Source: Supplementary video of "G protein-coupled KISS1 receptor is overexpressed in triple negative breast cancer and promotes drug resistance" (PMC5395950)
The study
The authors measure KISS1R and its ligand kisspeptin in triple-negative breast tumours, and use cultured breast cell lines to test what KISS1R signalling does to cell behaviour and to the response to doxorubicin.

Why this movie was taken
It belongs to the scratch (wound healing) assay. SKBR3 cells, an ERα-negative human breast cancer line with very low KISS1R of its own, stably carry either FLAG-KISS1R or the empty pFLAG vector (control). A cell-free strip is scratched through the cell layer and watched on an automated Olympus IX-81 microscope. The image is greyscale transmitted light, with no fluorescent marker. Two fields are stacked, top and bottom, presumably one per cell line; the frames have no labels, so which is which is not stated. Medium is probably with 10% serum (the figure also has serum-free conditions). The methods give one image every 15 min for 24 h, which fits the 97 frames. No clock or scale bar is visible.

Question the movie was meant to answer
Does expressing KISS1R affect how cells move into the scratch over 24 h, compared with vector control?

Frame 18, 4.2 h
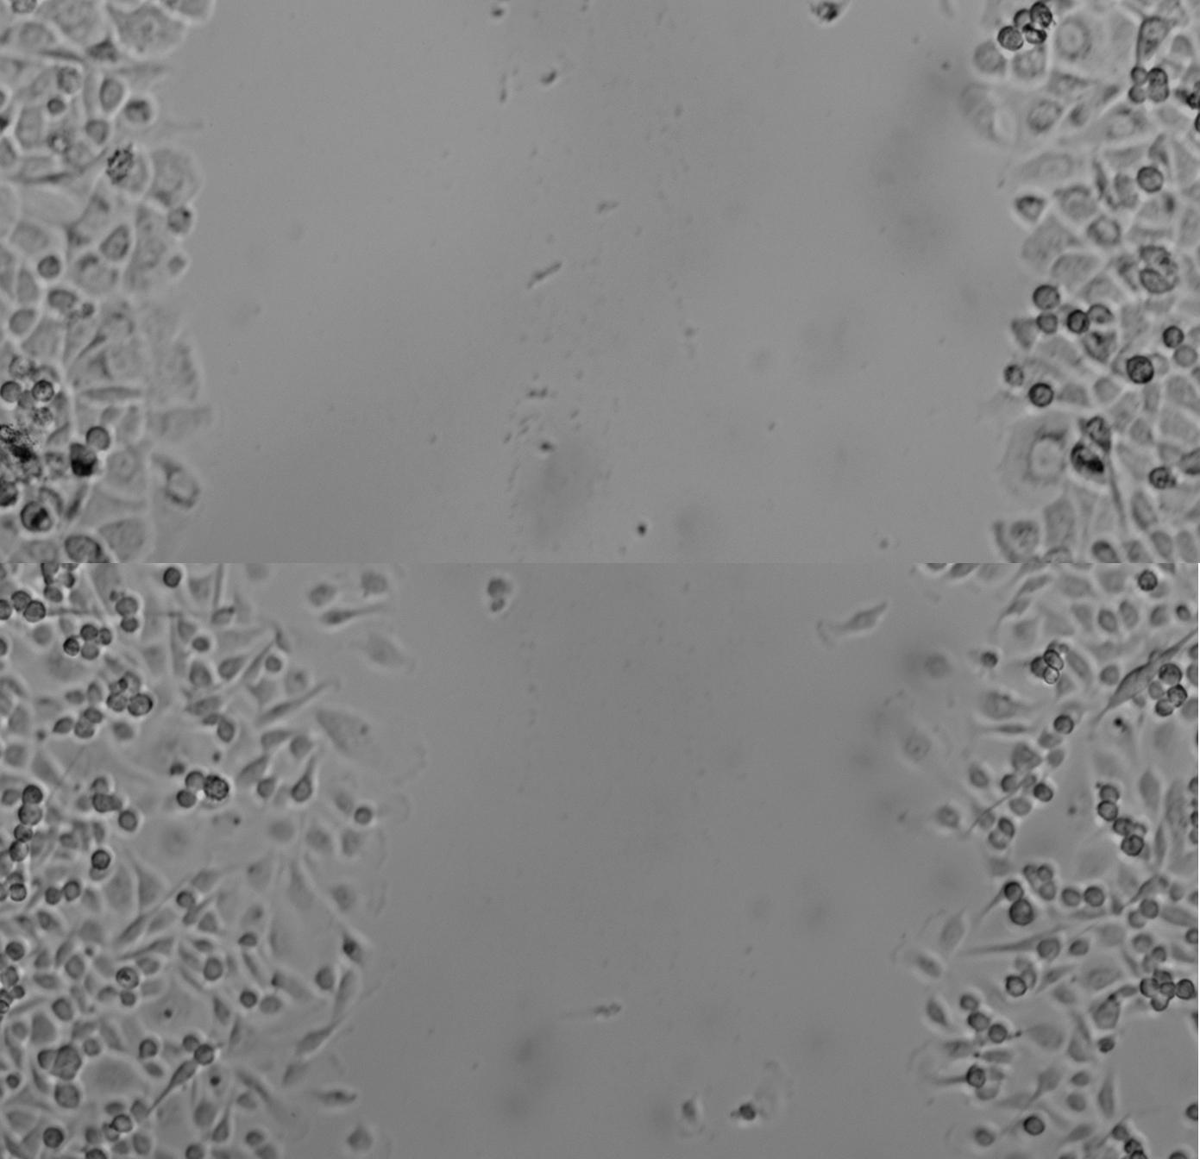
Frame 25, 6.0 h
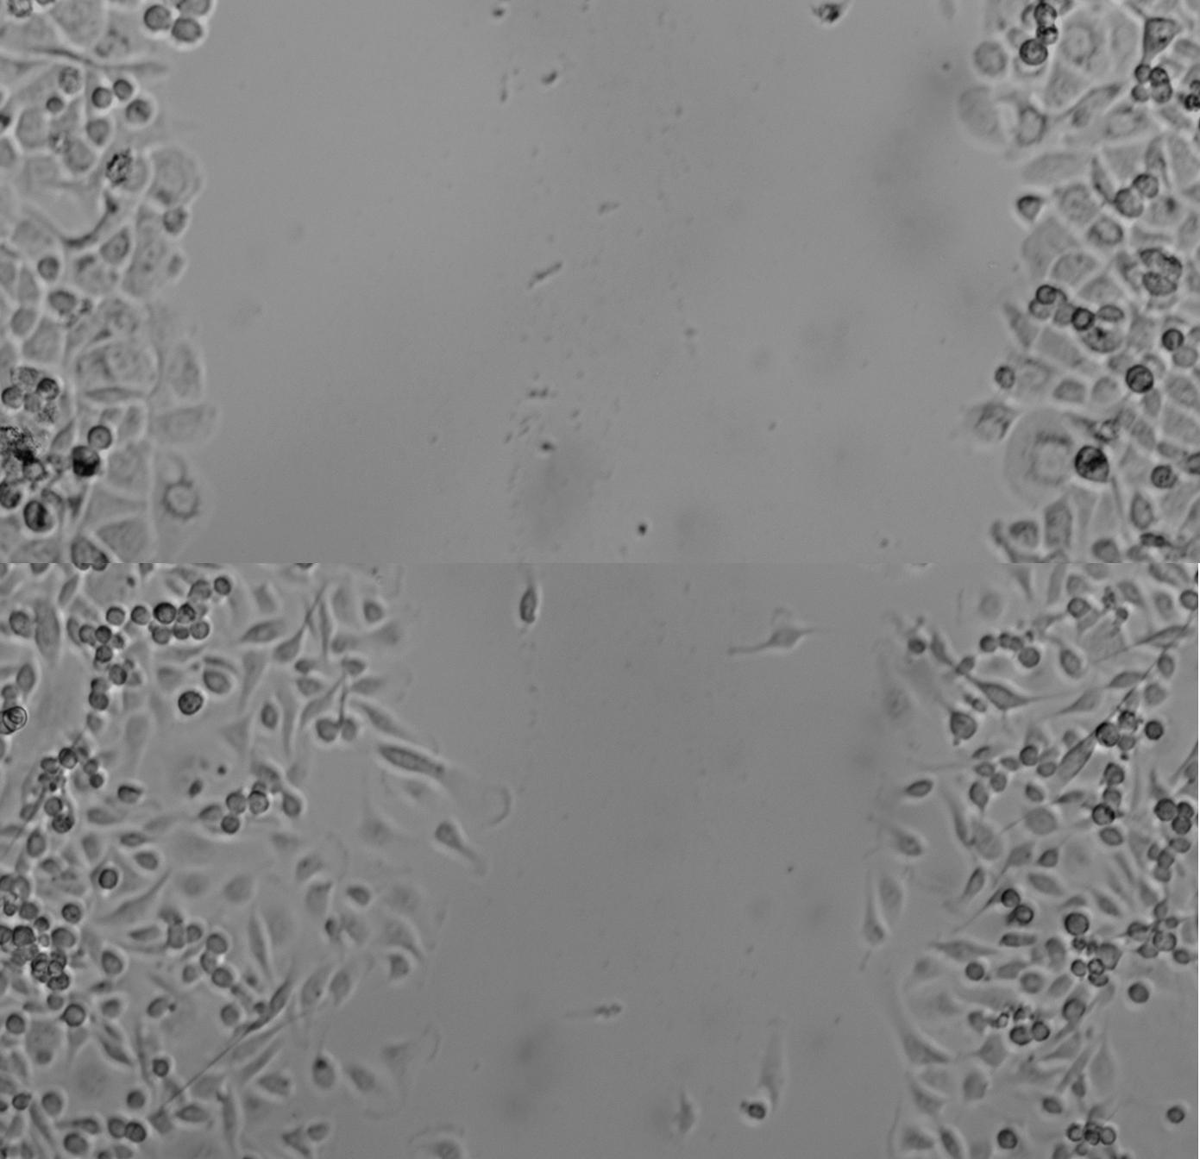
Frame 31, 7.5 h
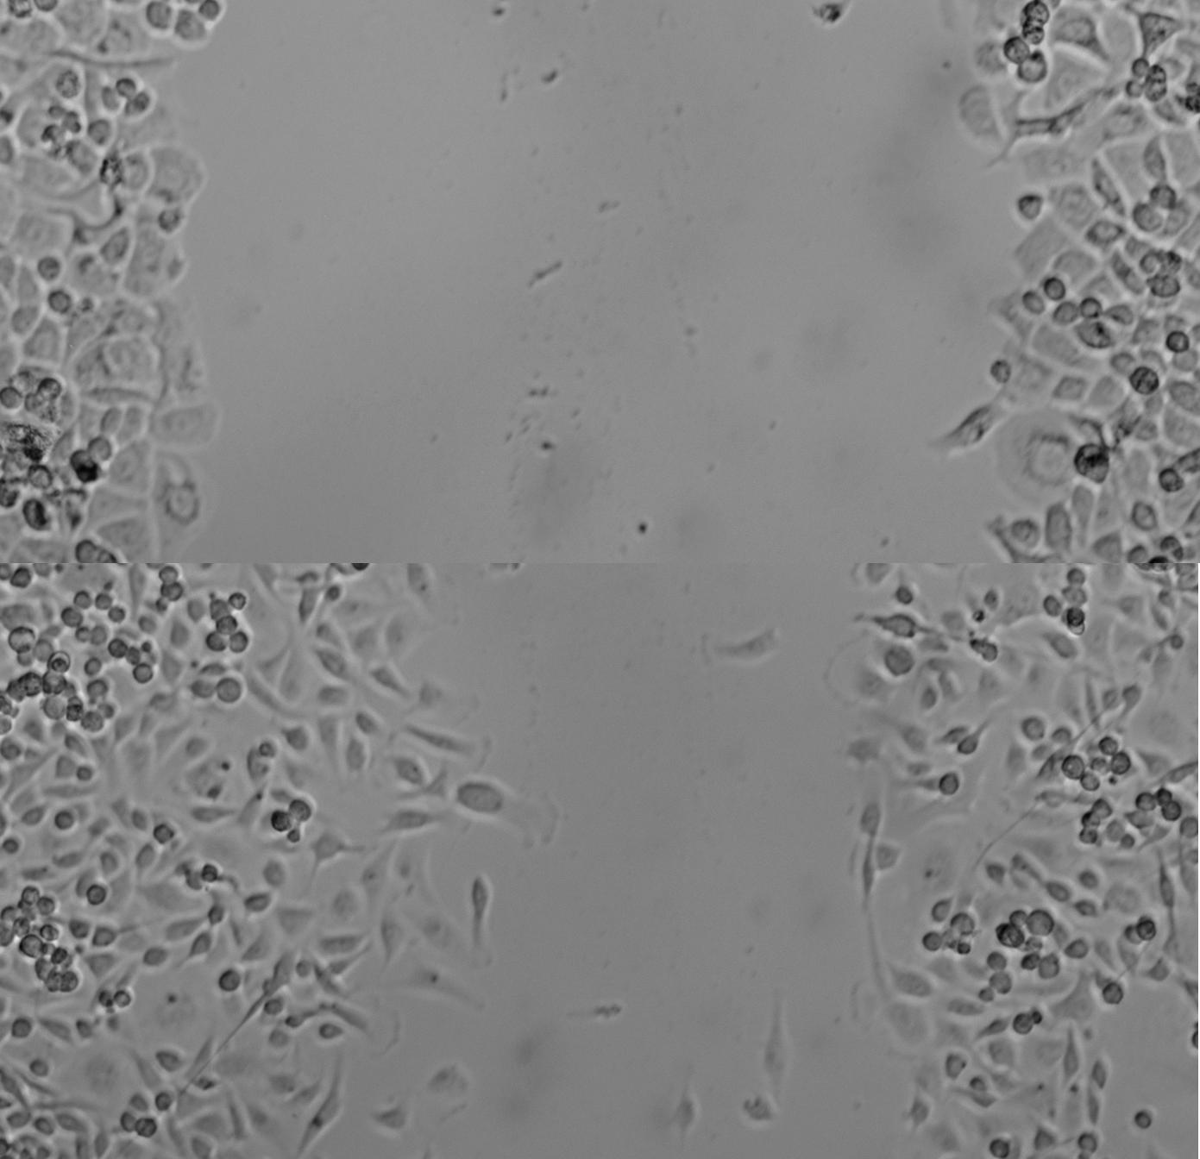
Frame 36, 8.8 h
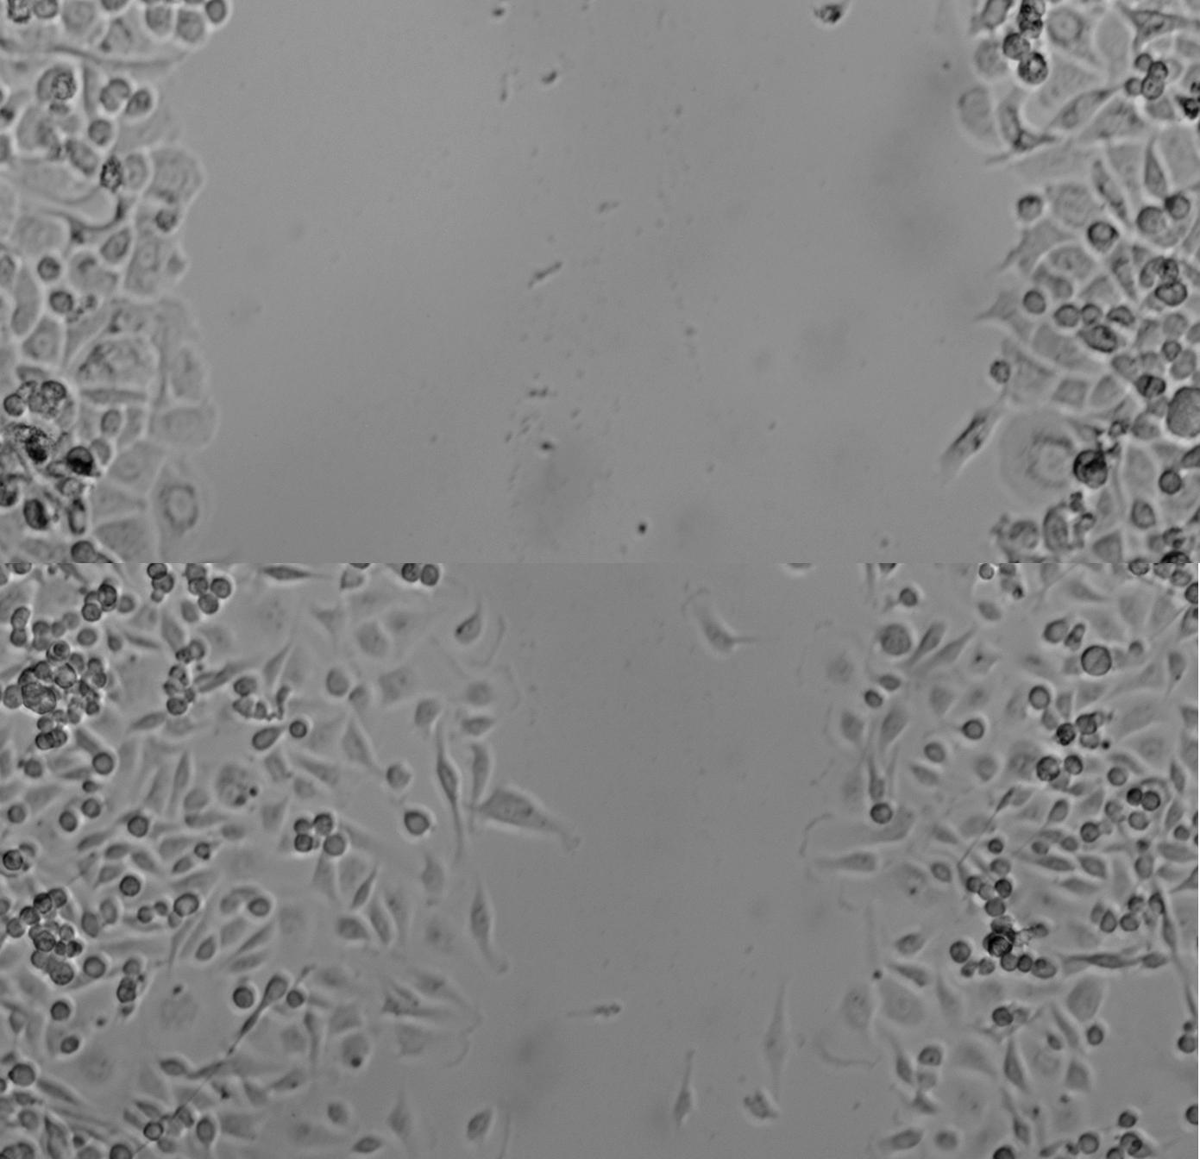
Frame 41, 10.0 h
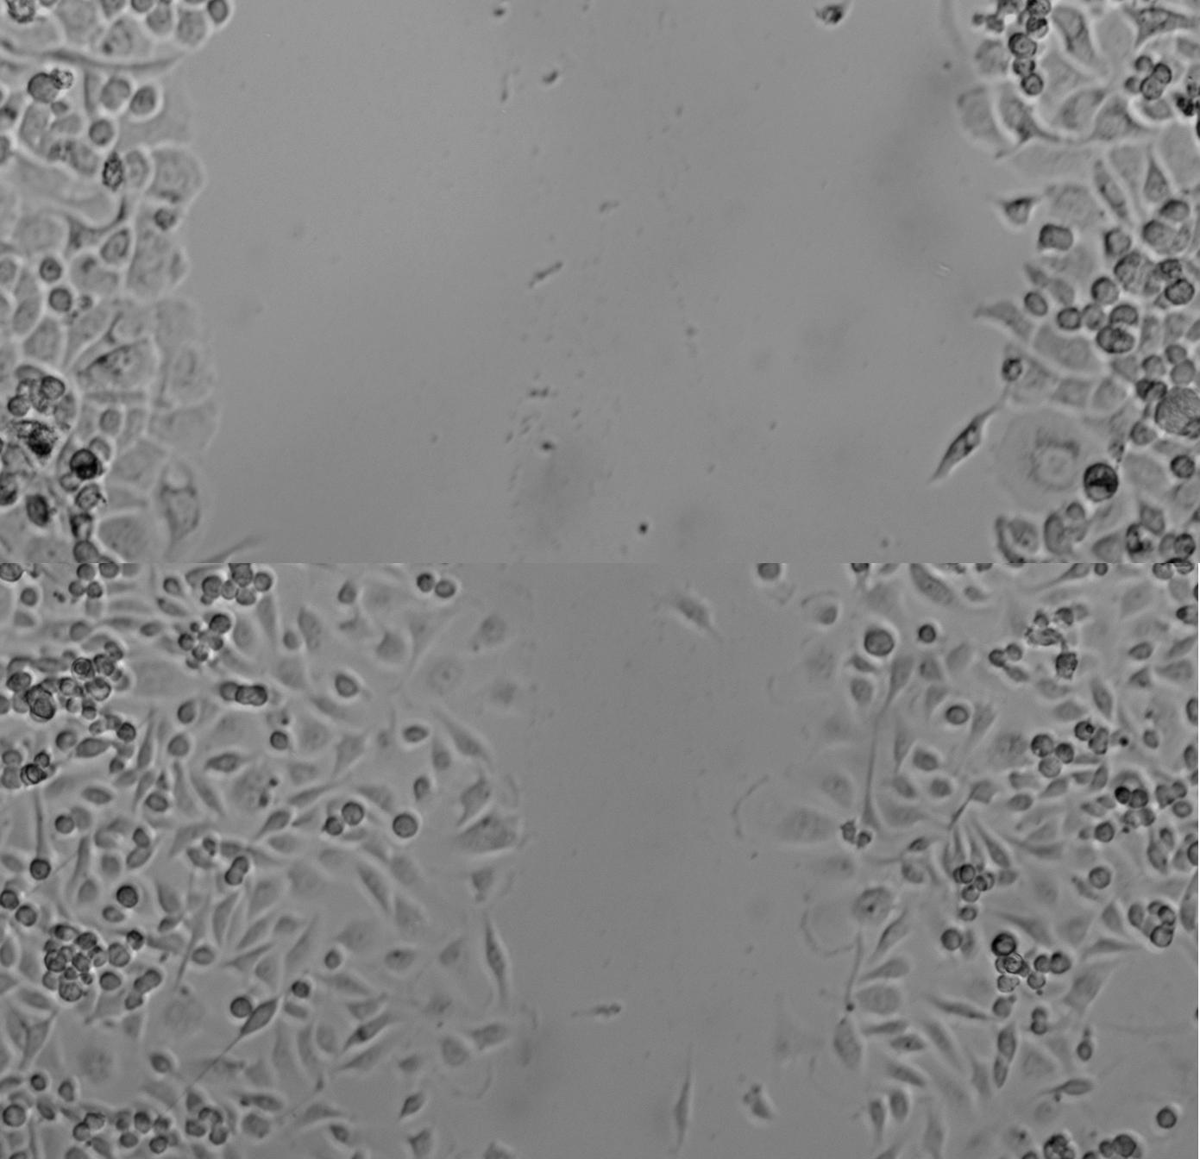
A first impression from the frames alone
Lower-line cells sort by attachment state: spread crawlers at the front, rounded clusters behind, and rounding returns once the strip is full. From about 4 to 16 h the cells entering the gap are mostly flat or spindle-shaped, while dark rounded cells collect in the original sheet regions on both sides. After the fronts meet (about 17.5-19.5 h), rounded cells become common across the former strip too. Individual cells can switch between the two states. This pattern suggests that rounding depends on local density or contact, so that crowding weakens substrate attachment and free space restores it. The alternatives are that only well-spread cells can leave the sheet, or that the late rounding is mostly mitosis. The background and the notes do not explain the spatial pattern.

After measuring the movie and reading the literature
Rounded cells return once the scratch closes
In one field of KISS1R-expressing breast cancer cells, the cells crawling into a scratch are almost all flat while rounded cells stay common in the old sheet, and rounded cells reappear once the gap closes; in about half of the events checked (7 of 14) they came from a cell that rounded up and split.

The first reader saw correctly. In the KISS1R line (the lower panel, by the supplement's legend), rounded cells begin equally common at the wound edge and deeper in the sheet. As the front moves, the edge loses them: at 17 h there are 0.2 per 10^4 covered pixels within 60 px of the front against 5.7 deep in the sheet. Near is below far in 7 of 7 bands at each of four times. In the strip, rounded density is flat at about 1 from 14 to 17.5 h, climbs at 0.48 per hour as the fronts meet, and reaches nearly half the sheet level by 24 h, at all five thresholds. The sheet stays roughly constant, so this is not a focus change.

The cause is not settled. There is no cell-cycle or death marker, no density series and no second wound. I followed 14 separate late strip events: 7 showed a rounded cell splitting, 2 were unclear and 5 did not, some being clumps that drifted in. Four of the seven blebbed or gave more than two bodies, so abnormal division or death may be included. In the sheet only 1 of 9 was clearly a division, because clusters hide the history. Division is therefore the largest identifiable source in the strip, not shown to be the source everywhere. Short mitosis alone does not suffice: 39 of 60 rounded cells in the final strip had been round for at least an hour. Mitosis-sized discs reach the sheet level by the end while smaller discs reach 40% of it, which fits slow build-up after division.

Crowding remains possible. Rounded tracks beyond 4 h were commoner in the sheet (23% against 5%), but tracking in clusters may inflate this, and late-starting tracks show no difference (9% against 8%). Rounded density follows distance from empty space early (rho 0.72) but not at the end (rho 0.19), and hardly follows a crude local cell count. Selection of flat cells at the front is likely to contribute early.

The vector control, which scarcely moves, has a weaker static edge gradient. With one field per line, nothing can be claimed about the receptor.

The source paper measures gap width; the passages and figures examined (Fig 2A, Supp Figs 1 and 2) do not discuss rounding, although the 18 h still hints at it. Supp Fig 2 shows the KISS1R line growing faster. The general behaviour is in print: SW620 and C33a floating cells arise mostly at division and can re-attach, and HeLa sheds mainly when confluent (PMC8124513). What is left is the pattern in one closing wound: a new case of a known kind.

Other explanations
1. Crowding detaches interphase cells and space restores attachment (reader; about 0.2). For: tile rounded density rises with distance from empty space (rho 0.72 at frame 41, 0.43 at 69) and with coverage (0.76, 0.58); the strip slope breaks at closure; 5 of 14 late strip events did not show division. Against: distance correlation gone by frame 97 (rho 0.19, p=0.14), coverage correlation only 0.27; weak link to a crude local spread-cell count (rho 0.01-0.38); 7 of 14 events split. A cell-poor lower-right patch keeps rounded clusters at its border from about 16 to 24 h, but may hold one very thin giant cell, so is not decisive.
2. Selection or sorting: flat cells crawl out, rounded ones are left, and loose rounded clumps later arrive (about 0.2 as the main cause; a likely contributor to the early gradient). For: sheet density constant while the front is depleted; some of the 5 non-dividing events are arriving clumps. Against: 7 of 14 strip events arise by splitting in the strip.
3. Short ordinary mitosis only (about 0.05). Against: in the final strip 39 of 60 linked rounded cells had been round for >=1 h and 10 for >=3.5 h.
4. Death or abnormal multipolar division (contributor): 4 of 7 splitting events blebbed or gave more than two bodies; one giant disc stayed round about 2.5-3 h before breaking up.
5. Focus or threshold artefact (very unlikely): same-frame sheet as control, 5 of 5 thresholds agree.

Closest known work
Nearest: PMC8124513 (opened, passages). Time-lapse of SW620 and C33a: most if not all floating cells arose during or shortly after division while still rounded; both, one or neither daughter re-attached; floating cells re-attach; HeLa sheds mainly at high confluence. Same: division as a source, reversible attachment, confluence dependence. Differs: other lines, fully floating cells, no wound. Left as new: only the map of rounded cells against front distance and closure time in one SKBR3-KISS1R wound.
PMC2080643 (opened): SK-BR-3 grows in complex patterns that defeat segmentation; no rounding dynamics.
Abstracts only: PMC7614879 (Ras-ERK alters mitotic rounding and re-spreading); PMC10165398, PMC10104879 (rounding on loss of adhesion; adhesion in mitosis); PMC11187114 (drug-induced viable detachment of breast cancer cells).

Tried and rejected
Duplicate frames and drift: none of note. The first parallel run returned nothing and was redone serially. Automatic spread-cell counts: miss flat front cells, so covered area was used. 'Coverage alone sets rounding': rejected, the strip has half the sheet density at 24 h though nearly all is covered. 'Specific to the lower line': a weaker static gradient exists above. Lower-right patch as a clean counterexample: dropped as ambiguous. 'Most late rounding is division': narrowed to 7 of 14 after the de-duplicated check. Extending it to the sheet: dropped, 1 of 9 clear.

